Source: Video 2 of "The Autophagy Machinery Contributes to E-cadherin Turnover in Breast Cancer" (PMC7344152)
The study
The authors raise or block autophagy in human breast cancer cell lines (MDA-MB-231, HCC1937, MCF7) with starvation or drugs and examine E-cadherin, an adhesion protein of cell-cell junctions, as well as cell shape and cell-cell contacts.

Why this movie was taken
It is one of a set of time-lapse videos following cultured cells under different conditions. The set includes nutrient starvation (Hanks' balanced salt solution) and DTT, a reducing agent used as a comparison treatment. The file has no descriptive caption and no label in the frames, so the condition is not certain; from file order it may be starvation. The cells are most likely HCC1937, grown to confluence before treatment. Single panel, greyscale transmitted light, no fluorescent marker. Methods give one image every 20 min for 20 h, which fits the 60 frames; no printed clock. The timing of treatment relative to the first frame is not stated. No scale bar.

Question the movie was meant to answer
How do the shape, contacts and arrangement of the cells behave over time under this condition?

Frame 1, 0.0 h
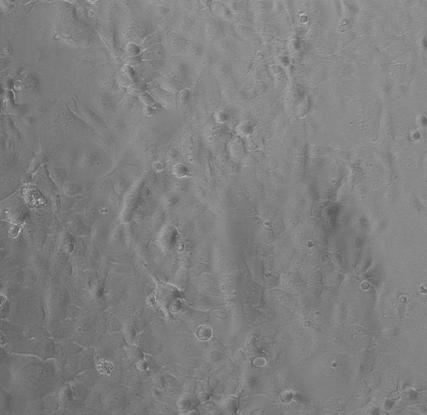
These are human breast cancer cells, most likely the HCC1937 line, grown until they form a continuous layer. In epithelial sheets generally, E-cadherin molecules on adjoining cells bind each other in the presence of calcium, and catenins couple them to the actin cortex. How tightly neighbours hold together depends on this adhesion, on actomyosin tension and on grip to the substrate. E-cadherin is also continually internalised, then recycled or degraded, so a change in nutrients or autophagy could alter contacts. Starvation suppresses mTORC1 and induces autophagy, whereas DTT disrupts disulphide bonds and stresses protein folding in the ER; which treatment applies here is uncertain. Without a marker, the movie can report shape and contact but not autophagy or E-cadherin itself.

At this point the cells are mostly flat and spread, so thin that their edges barely refract light and many borders cannot be traced. Only some margins stand out, as raised ridges or angular edges drawn into fine processes, suggesting local tension or thicker, overlapping edges. Scattered round bodies and a few granular clumps are probably loosely attached, dividing or dying cells, plus debris. The sheet looks largely continuous with no obvious wide gaps, though treatment may already have begun.

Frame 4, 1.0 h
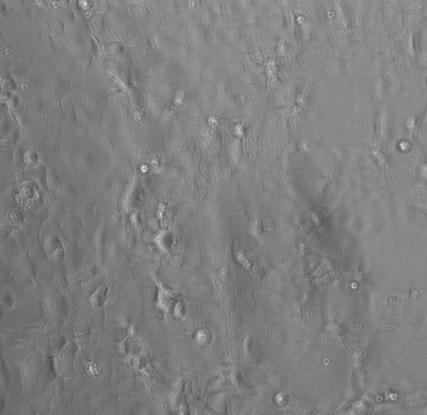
The cells still hold together as a spread layer after an hour, with modest local reshaping and no clear collective retraction. The elongated raised cell and the angular cell below it stay nearly in place, which implies lasting grip on the substrate or on their neighbours. The angular cell looks more compact and its long fine process is harder to follow, so actomyosin tension may be drawing its edges in. A few oval cell bodies also stand out more on that side of the sheet. Focus shifts between frames, however, so the faded borders cannot be read as lost junctions.

The granular clump loosens into a ring of granules around a rounder centre, probably a dying cell or its remains. Small round bodies shift, which fits weak attachment. If this is starvation, mTORC1 signalling and autophagy could already be changing, since in other cells they respond within an hour, but contacts show no matching break-up yet.

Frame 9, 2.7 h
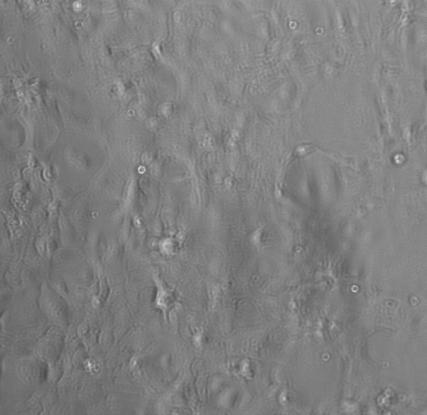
The cells are remodelling individually while the layer stays mostly together. On the side of the sheet away from the angular cell, a strip of layer separates two featureless patches that were already outlined within the first hour. The small body at the strip's corner, faint at 1.7-2.0 h, is sharp and raised with tapering processes by 2.4 h, and the curved border beside it stands out more. This strip probably thickened or came under actomyosin tension. The patches change little in size, so they could be very flat cells, fluid-lifted domes or early gaps; transmitted light cannot decide.

The compact cell above the angular cell gains a fringe of short projections by 2.0 h and keeps it, which fits blebbing or retraction fibres left as its edge pulls in. The angular cell keeps its place and corners, so its grip persists, while the oval body beside it becomes indistinct. The elongated cell nearer the top loses its long, raised profile, by flattening or retracting.

These scattered changes suggest local shifts between contraction and adhesion, not yet sheet-wide junction loss; they do not identify the treatment.

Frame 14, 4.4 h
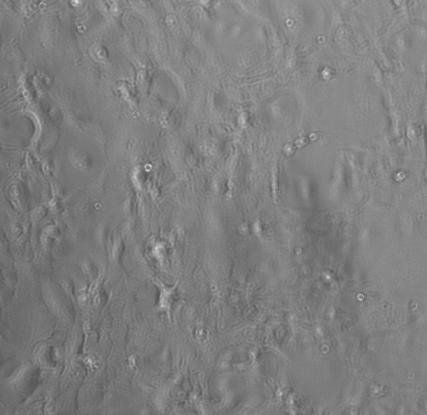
Contraction now seems to be drawing in individual cells and edges at several sites, while the layer keeps its overall continuity. Near the left edge of the sheet, a faint curved border thickens into a sharp crescent by 3.7 h. A granular, fringed cell above it lengthens into a ridge in line with it, and fine lines fan out beside it, probably retraction fibres still gripping the substrate. Next to the crescent, a very large flat cell shows a rounded body with granules inside, most likely its nucleus, so smooth areas here can be living cells. The long ridge beside the small bright ring holds its shape until 3.7 h, then shortens and curls within about 40 minutes, as if an anchorage gave way. The angular cell instead ends with a concave edge slung between two corners, as expected when cortical tension pulls between adhesions that hold.

Between the two smooth patches across the sheet, the dividing strip thins from 4.1 h, and its small tapered body is drawn out into a row of three beads along it. This fits a bridge stretching before it fails, though apoptotic fragmentation could also bead. E-cadherin's part remains untested.

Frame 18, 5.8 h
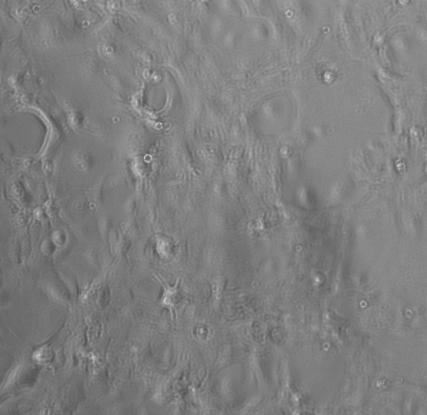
Tension now seems to be opening the layer at discrete places. Across the sheet, the strip between the two smooth patches gives way: its beads draw out into a straight thread at 4.7 h, the thread fades and is gone by 5.4 h, and the patches run together into one large smooth area. This fits a stretched bridge that snapped. The area may still be lined by a thin cell.

The crescent backs steadily into its neighbours over the whole interval, lengthening while the smooth area it encloses grows and the fine lines beside it fade. This best fits a thickened free border pulling away from a small gap, probably with actomyosin tension exceeding local adhesion.

Near the upper elongated cells, a granular cluster reorganises more abruptly: between 5.4 and 5.8 h it resolves into an oval smooth space rimmed by beaded, bleb-like material. This may be a second opening, a lifted thin cell or a large vacuole.

Below the crescent, two adjoining round bodies become distinct by 5.8 h. A division is possible, but a two-part body already lay there at 1.0 h, so a pair of cells or nuclei rising into view is as likely. Neither E-cadherin loss nor the treatment can be inferred.

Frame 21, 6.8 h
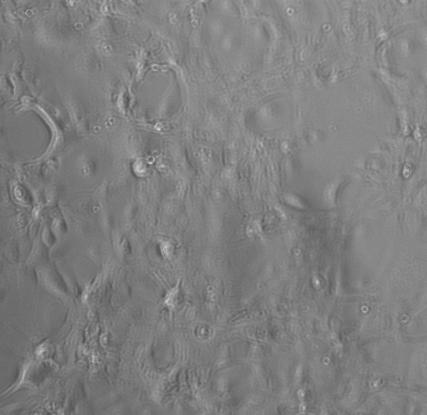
The layer now opens mainly at the oval space near the upper elongated cells. It roughly doubles in width in an hour as its edges move outward in all directions, and by 6.8 h it reaches the curved border that lay outside it, with beaded material carried along. Its former inner rim blurs by 6.1 h but persists as a soft fold across the space, so a thin cell or film probably still spans part of it. A space widened by contracting neighbours is more likely than a single vacuole, though a swelling blister is possible. The crescent backs away more slowly and curls around its lower end, as a tensed free edge does when it rounds up.

Loss of grip is also spreading cell by cell. The ridge beside the small bright ring pulls into a ball by 6.4 h. The angular cell loses one upper corner, leaving faint lines that are probably retraction fibres, so its anchors no longer all hold. A round body farther across the sheet breaks into granules by 6.1 h and then fades, probably a dying cell.

The two adjoining round bodies stay paired and end slightly tapered, which does not settle whether they are daughter cells.

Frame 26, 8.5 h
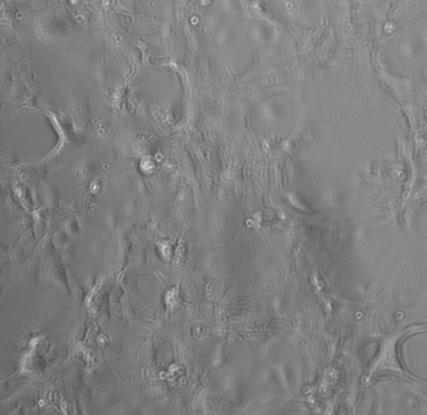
Contractile tension is still opening the layer, but the most active site has moved. At the edge of the sheet opposite the crescent, a smooth space enters the field by 7.5 h and widens through 8.5 h. The cell beside it is drawn into a triangular web with deeply concave sides and thin corner arms. That shape fits actomyosin cables pulling between a few surviving anchors, at junctions or on the substrate, with probable gaps on both sides.

The oval space, by contrast, has stopped growing. One side keeps a thickened rim, while the opposite side becomes irregular and granular material crowds its lower end, so the opening is not a simple one-way process. The crescent advances little, but its smooth arc sharpens into a bend, probably where one neighbour pulls hardest.

The angular cell loses its upper spike and becomes more compact, and a small round body appears between the crescent and the cells below by 7.8 h, probably a detached or dying cell. Weakened E-cadherin adhesion could contribute, but the images cannot separate it from lost substrate grip.

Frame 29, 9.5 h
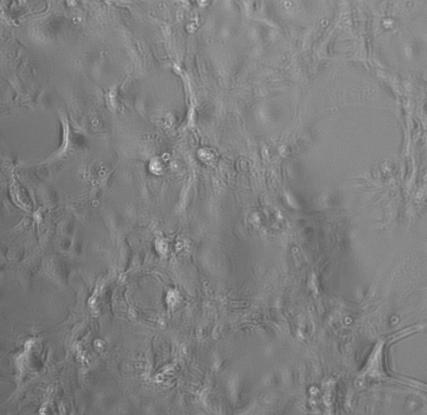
Tension is now pulling free borders straight between fewer anchors, and a thin layer seems to be parting within the large smooth area across the sheet. A fine arc, barely visible at 8.5 h and clear by 9.2-9.5 h, divides that area into a faintly speckled zone outside and a featureless field inside. This fits the margin of a very flat cell or film bordering bare substrate.

The thickened rim of the oval space becomes a taut cord with a bright knot at each end, as expected of an actomyosin-rich edge held at two points. Beyond its lower end a beaded strand appears by 8.8 h, shortens by 9.2 h and is a compact granular body at 9.5 h. This is probably a cell or process that lost its far attachment and recoiled; apoptotic shrinkage is also possible.

The crescent straightens with little advance. The web-like cell narrows to a triangle with straight, drawn-out arms, while the small smooth space on its inner side is lost from view. Below the ball, a round outline sharpens beside a compact cell, perhaps a new opening or a flat cell's border.

The small round body near the crescent stretches into a thin strand by 9.2 h and then fades, so it may have re-spread or disintegrated.

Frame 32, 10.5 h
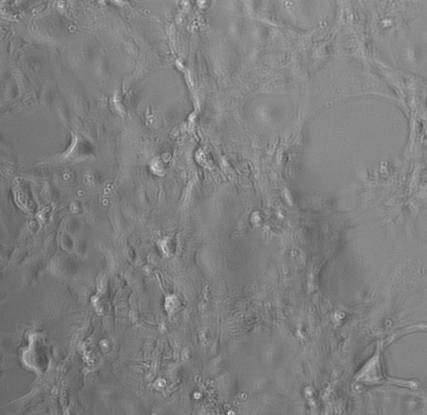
Anchors are now failing one at a time, so many tensed edges shorten and recoil, while the large smooth area opens steadily. Its fine arc moves outward through the interval and sharpens, enlarging the featureless field and narrowing the speckled zone beyond. This favours a thin cell's free margin withdrawing from bare substrate over a stationary cell border.

The crescent backs further into its neighbours while its upper limb dwindles, leaving a short, three-cornered fold by 10.5 h, as expected when a contractile edge loses one attachment but keeps others. The web-like cell's lower arm ends in a knob by 10.2 h and is shorter at 10.5 h, probably after losing its far grip; its upper arm still holds. The cord beside the oval space persists but kinks near its lower knot, so the pull there has probably changed direction.

The round outline below the ball breaks up between 10.2 and 10.5 h, leaving a straight process on the compact cell. That argues against the stable opening suggested earlier; a thin border probably collapsed. Whether junctions or substrate adhesions are failing remains unresolved.

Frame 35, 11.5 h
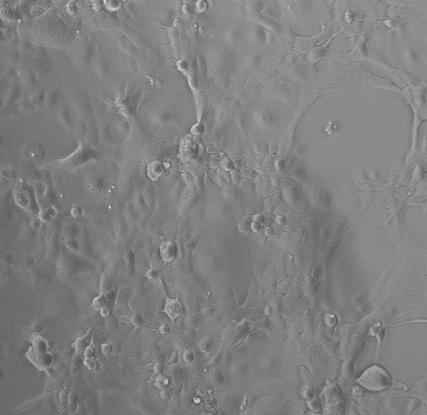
Retraction now outruns adhesion in single cells, and the web-like cell shows it best. It is still a triangle with long arms at 10.8 h, domes up by 11.2 h, and is a smooth compact body by 11.5 h, with its upper arm reduced to a thread ending in a small knob. Its cortex probably contracted once too few anchors remained; the thread is likely a leftover tether.

Other sites still hold tension. The cord stays taut as its lower knot rounds into a bead, and a granular body moves up against it by 10.8 h, then stays and roughens, fitting a detaching or dying cell. The crescent's remnant flattens into a wing-like fold.

Around the large smooth area, the arc is clearer and the cells on its far side narrow into branched strands, which favours a true opening. A granular cluster drifts steadily across it, though a thin cell underneath remains possible. Sharper focus from 11.2 h exaggerates how many borders and round bodies seem new.

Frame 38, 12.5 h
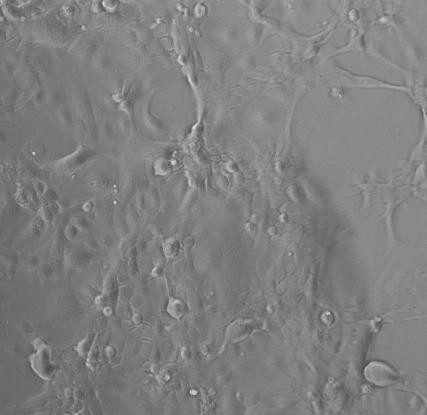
Tension is now gathering the layer into suspended strands, most clearly along the upper border of the large smooth area. Its fine arc persists at 11.9 h, thickens into a tapering band by 12.2 h, and is a taut strand by 12.5 h, with a second smooth space behind it. A contractile border that has parted from its neighbours on both sides would look like this, which strengthens the case for a true opening. The granular cluster, moving mostly between 11.9 and 12.2 h, ends against the strand.

Inside the oval space, a small dimple opens into a crescent-shaped rim between 11.9 and 12.2 h, and the rim moves outward through 12.5 h. This fits a perforation growing in a thin cell or film that had still spanned the space, although a flat cell shifting its margin could look similar. The cord beside it holds while its lower bead and the granular body stretch into one another and ridges splay below, so the pull is probably reaching neighbouring cells.

Single cells still lose anchorage: the web-like cell's thread is no longer visible at 12.5 h, and its body is now a smooth oval. Between the gaps, a spiky border rises into a raised cell that keeps tapered ends, so its contraction is only partial.

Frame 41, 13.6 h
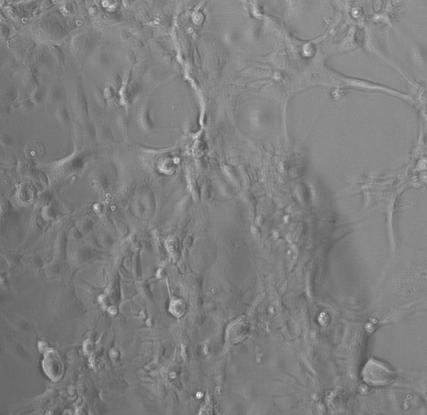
Tension now persists in a network of strands and tethers, while cells within it round up and the oval space deepens. The lower margin of the oval backs away steadily and sharpens into a concave edge, and the curved rim inside it drifts outward more slowly, so the thin layer there is probably still withdrawing. The cord beside the space gathers into a narrower strand above and its lower knot compacts, so pull is redistributed around the opening.

In the lower part of the sheet, fine straight lines resolve between a dark elongated cell and a tethered round cell by 12.9 h, framing small many-sided spaces. These are probably contacts drawn out as the cells part, or thin cells becoming perforated. The lower lines fade by 13.6 h as a small body at their base breaks up, but the round cell's tether holds.

Beside the large smooth area, an elongated cell becomes a teardrop by 12.9 h and round by 13.2 h, fitting detachment, mitotic entry or death.

The web-like cell's smooth body regains corners, so it probably remains attached. The large smooth area shows no sudden widening.

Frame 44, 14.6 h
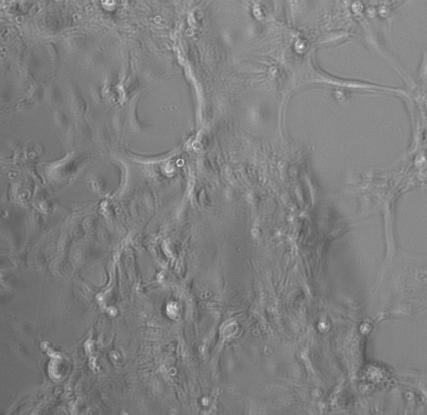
Tension is now shaping neighbouring smooth areas into a mesh of curved, rimmed borders, while one contracted cell appears to die. The cell borders below the oval space thicken into a continuous arc that meets the cord, and this arc keeps backing away, deepening the opening. A second arc, faint at 13.9 h and distinct from 14.2 h, bounds the smooth area facing the crescent's wing-like remnant. That area still holds the granular, nucleus-like body of the large flat cell, so it is more likely a living, very thin cell than a bare gap. The arc is then probably the thickened edge of neighbours drawing back from that cell. The strand above the large smooth area slims and straightens, keeping its anchors.

The web-like cell stays smooth and angular through 13.9 h, then becomes a cluster of granules or blebs by 14.2 h and stays so. This favours apoptosis or another form of death over the durable attachment I suggested earlier. The round cell's tether is lost from view by 14.6 h, probably through detachment, though softer focus could hide a thin thread. Adhesion loss may have preceded death here, but E-cadherin's role remains untested.

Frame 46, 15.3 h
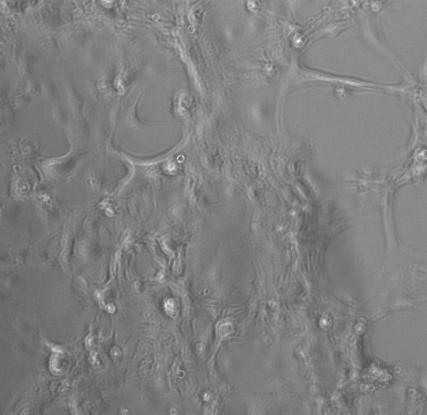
The cord beside the oval space has given way at its lower end, and the load is passing to the remaining rims. Between 14.6 and 14.9 h its lower stretch is lost and the granular body at its base shifts up along the rim into the margin of the space, about as expected if an anchor fails and a tensed cord recoils, dragging a dying or loosely held cell with it. By 15.3 h the lower arc sweeps smoothly up to that body, so the border has been re-formed rather than abandoned.

The arc facing the crescent's remnant backs away steadily and sharpens into a bend that meets the oval's rim in a Y. A three-way junction of this kind suggests balanced tension between borders. On one side lies the oval opening; on the other lies the large flat cell, whose nucleus-like body stays in place as the arc recedes. The thick neighbours are therefore probably sliding off or away from a cell that keeps its own grip, and those between are squeezed into a narrow bridge.

The strand above the large smooth area holds, but its inner anchorage shifts back as the space behind it enlarges, and the elongated cell bordering that space becomes ragged, probably by partial retraction.

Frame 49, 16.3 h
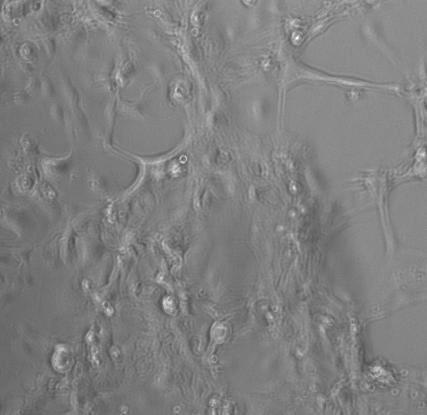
The oval opening and the flat cell beside it now meet along a thin shared border, as thick neighbours keep drawing back. The arc around the flat cell recedes slowly and steadily, carrying the three-way junction with it, so the border shared with the oval lengthens and straightens while its far corner stays put. The flat cell's nucleus-like body hardly moves, so this looks like retreat of the neighbours rather than a shift of the whole region. Sliding of this kind suggests unequal tension, with the cells beneath the oval probably pulling hardest. The oval's inner edge becomes a straight cord by 16.3 h, and the fold within it draws toward that edge as a ragged flap, probably after losing its lower attachments.

The strand above the large smooth area remains intact, but its inner end broadens into a web as that anchorage backs further away. In the lower sheet, a partly tapered cell becomes round between 15.9 and 16.3 h, through detachment, mitotic entry or early death. The formerly tethered round cell stays round with no thread in view.

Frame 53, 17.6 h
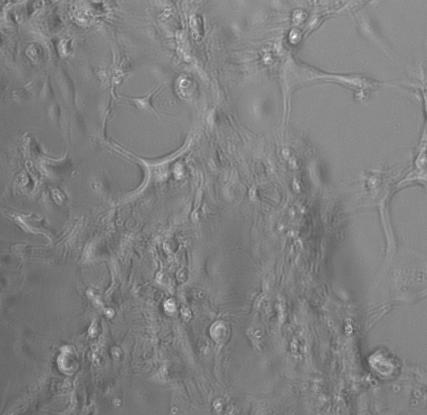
Tension is now collapsing thin remnants inside and between the openings, while the main rims hold. In the oval space, the ragged flap gathers into an arched band by 16.9 h, folds up by 17.3 h, and is a small three-pointed body at 17.6 h, slung from the inner cord with fine threads toward the far side. It is probably what remained of a thin cell or film across the space, contracting between its last tethers. The three-way junction drifts only slightly, so the pulls on it are closer to balance than before.

The strand above the large smooth area is failing at its far end. From 16.9 h its thick part shortens, leaving a thin thread that still reaches the opposite cells, which suggests retraction without full release.

At the sheet's left edge, a new folded border sharpens from 16.9 h beside fine lines, probably retraction fibres, so retraction is still starting elsewhere. The granular remains of the web-like cell become a smooth-rimmed round body by 17.3 h, probably swelling after death rather than recovering.

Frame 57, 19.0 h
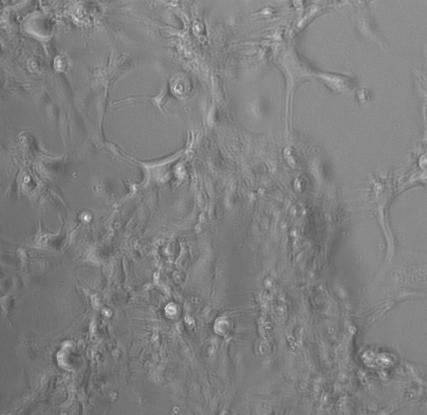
The strand above the large smooth area has lost its far anchor. Its thin thread is still there at 18.0 h but gone by 18.3 h, when the free end droops and the strand begins shortening into a tapered stump. A granular body carried at its tip stands apart by 19.0 h. The recoil is limited, so the inner web still bears tension, and the release makes a true opening more likely.

Rims are now fraying where they had held. The lower border around the large flat cell loses its smooth edge from 18.3 h and ends as a beaded line with a bright knot, while the three-way junction and the cell's nucleus-like body persist. The oval's far lower rim splits into fine parallel threads, probably retraction fibres. The three-pointed body is drawn toward the far-side round cell, its inner thread lengthening, so the pull there is unequal.

The folded border at the left edge collapses by 18.6 h into a concave, spiked form. The swollen remains of the web-like cell break into granular lobes by then, supporting death.

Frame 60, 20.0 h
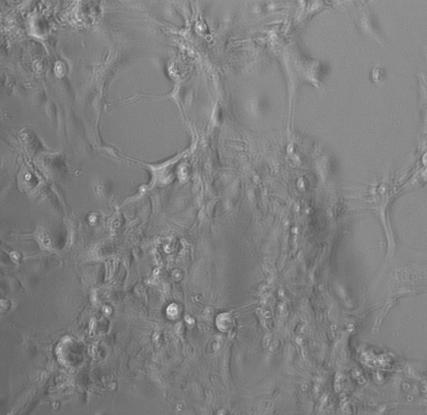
Tension is re-forming a border at the oval space while the released strand finishes recoiling. The three-pointed body is drawn against the far-side round cell by 19.3 h. By 19.7 h a line runs from it to the frayed lower rim, and by 20.0 h this is a straight cord. The parallel threads I called retraction fibres were therefore probably load-bearing tethers, now gathered together. The inner thread survives but thins. The round cell loses its smooth outline and turns granular by 20.0 h, probably dying while still tethered.

The strand's stump shortens steadily into a blunt knob on the web, while the granular body that left its tip drifts away. The web's long lower arm thins but stays anchored. The lobed remains of the web-like cell crumble further.

Over 20 h, openings formed piecemeal as thin layers parted, single anchors failed and some cells died, leaving thinned bridges and clusters. Some very flat cells, with nucleus-like bodies still in view, kept their spread shape beside the openings. The pattern fits weakened adhesion, but cannot separate E-cadherin loss from lost substrate grip, or identify the treatment.

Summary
A cell sheet stays whole while junctions and substrate grip balance cortical tension, probably generated by actomyosin. Here that balance failed piecemeal. At 0.0 h the cells were flat and largely continuous. Individual cells and edges drew in from about 2-4 h, and by 5.4 h a thinned strip across the sheet had snapped, joining two smooth patches into one large area. By 5.8 h a crescent-shaped border was backing into its neighbours and an oval space was forming, which roughly doubled in width by 6.8 h. Another rimmed space widened beside a web-like cell from about 7.5 h.

Some smooth areas were still covered by thin cells or films, which then seemed to part: a fine arc withdrew across the large area from about 8.5 h, and a curved rim opened inside the oval at about 12 h. Borders thickened into cords, arcs and strands. The oval deepened until about 15 h, when its rim met the edge of a large flat cell at a three-way junction. Anchors then failed singly: the cord gave way by 14.9 h and the long strand released by 18.3 h. Some contracted cells turned granular, probably dying. At 20.0 h thinned bridges, clusters and a few very flat cells surrounded the openings.

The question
The movie answers this partly. Cells changed from flat and spread to contracted, rounded or stretched between anchors, and a near-continuous layer became a perforated mesh. Comparing 0.0 h with 5.8, 11.5, 15.3 and 20.0 h shows this best. The featureless share of the field rose from about 1% to about 6%. In a companion recording (Video_1) it stayed near 1% and no rimmed openings spread, though cells clustered. In another (Video_3) openings were visible by the fourth frame and the layer broke up far more widely. Perforation is therefore not inevitable in this culture, but none of the files is labelled, so the difference cannot be assigned to starvation or DTT.

Not every smooth area was a gap: the one facing the crescent held a nucleus-like body from 0.7 h to 20.0 h. The strand's release at 18.3 h supports a true opening at the large area. Many contacts persisted as tethers or shared rims. The movie cannot say whether E-cadherin, autophagy, substrate grip or death drove the change.

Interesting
1. Openings seem to form in two steps: thick neighbours contract off a smooth area, then a thin cell or film still covering it parts. In contractile smooth-muscle sheets, new holes can likewise stay partly covered by strained cells that later tear off (PMC10008632). I am fairly confident for the large area, less for the oval. A membrane label imaged in depth would show whether a film was there.

2. The large area and the oval did not close, despite taut rims; only the crescent's space stopped widening and later looked smaller. In other epithelia, contractile cables and crawling edges close gaps (PMC4510701). Protrusion or rim continuity may be impaired here, or cells too few; I am unsure which. Test with live actin and myosin reporters, then restore nutrients; checking the medium's calcium would exclude direct cadherin weakening.

3. The web-like cell was compact and smooth from 11.5 h, then granular by 14.2 h, and its remains swelled and broke up by 18.6 h, while flat neighbours stayed spread. Anchorage loss may precede death, or be an early sign of it; I am unsure which. Imaging a caspase reporter with adhesion markers, with and without caspase inhibition, would establish the order.

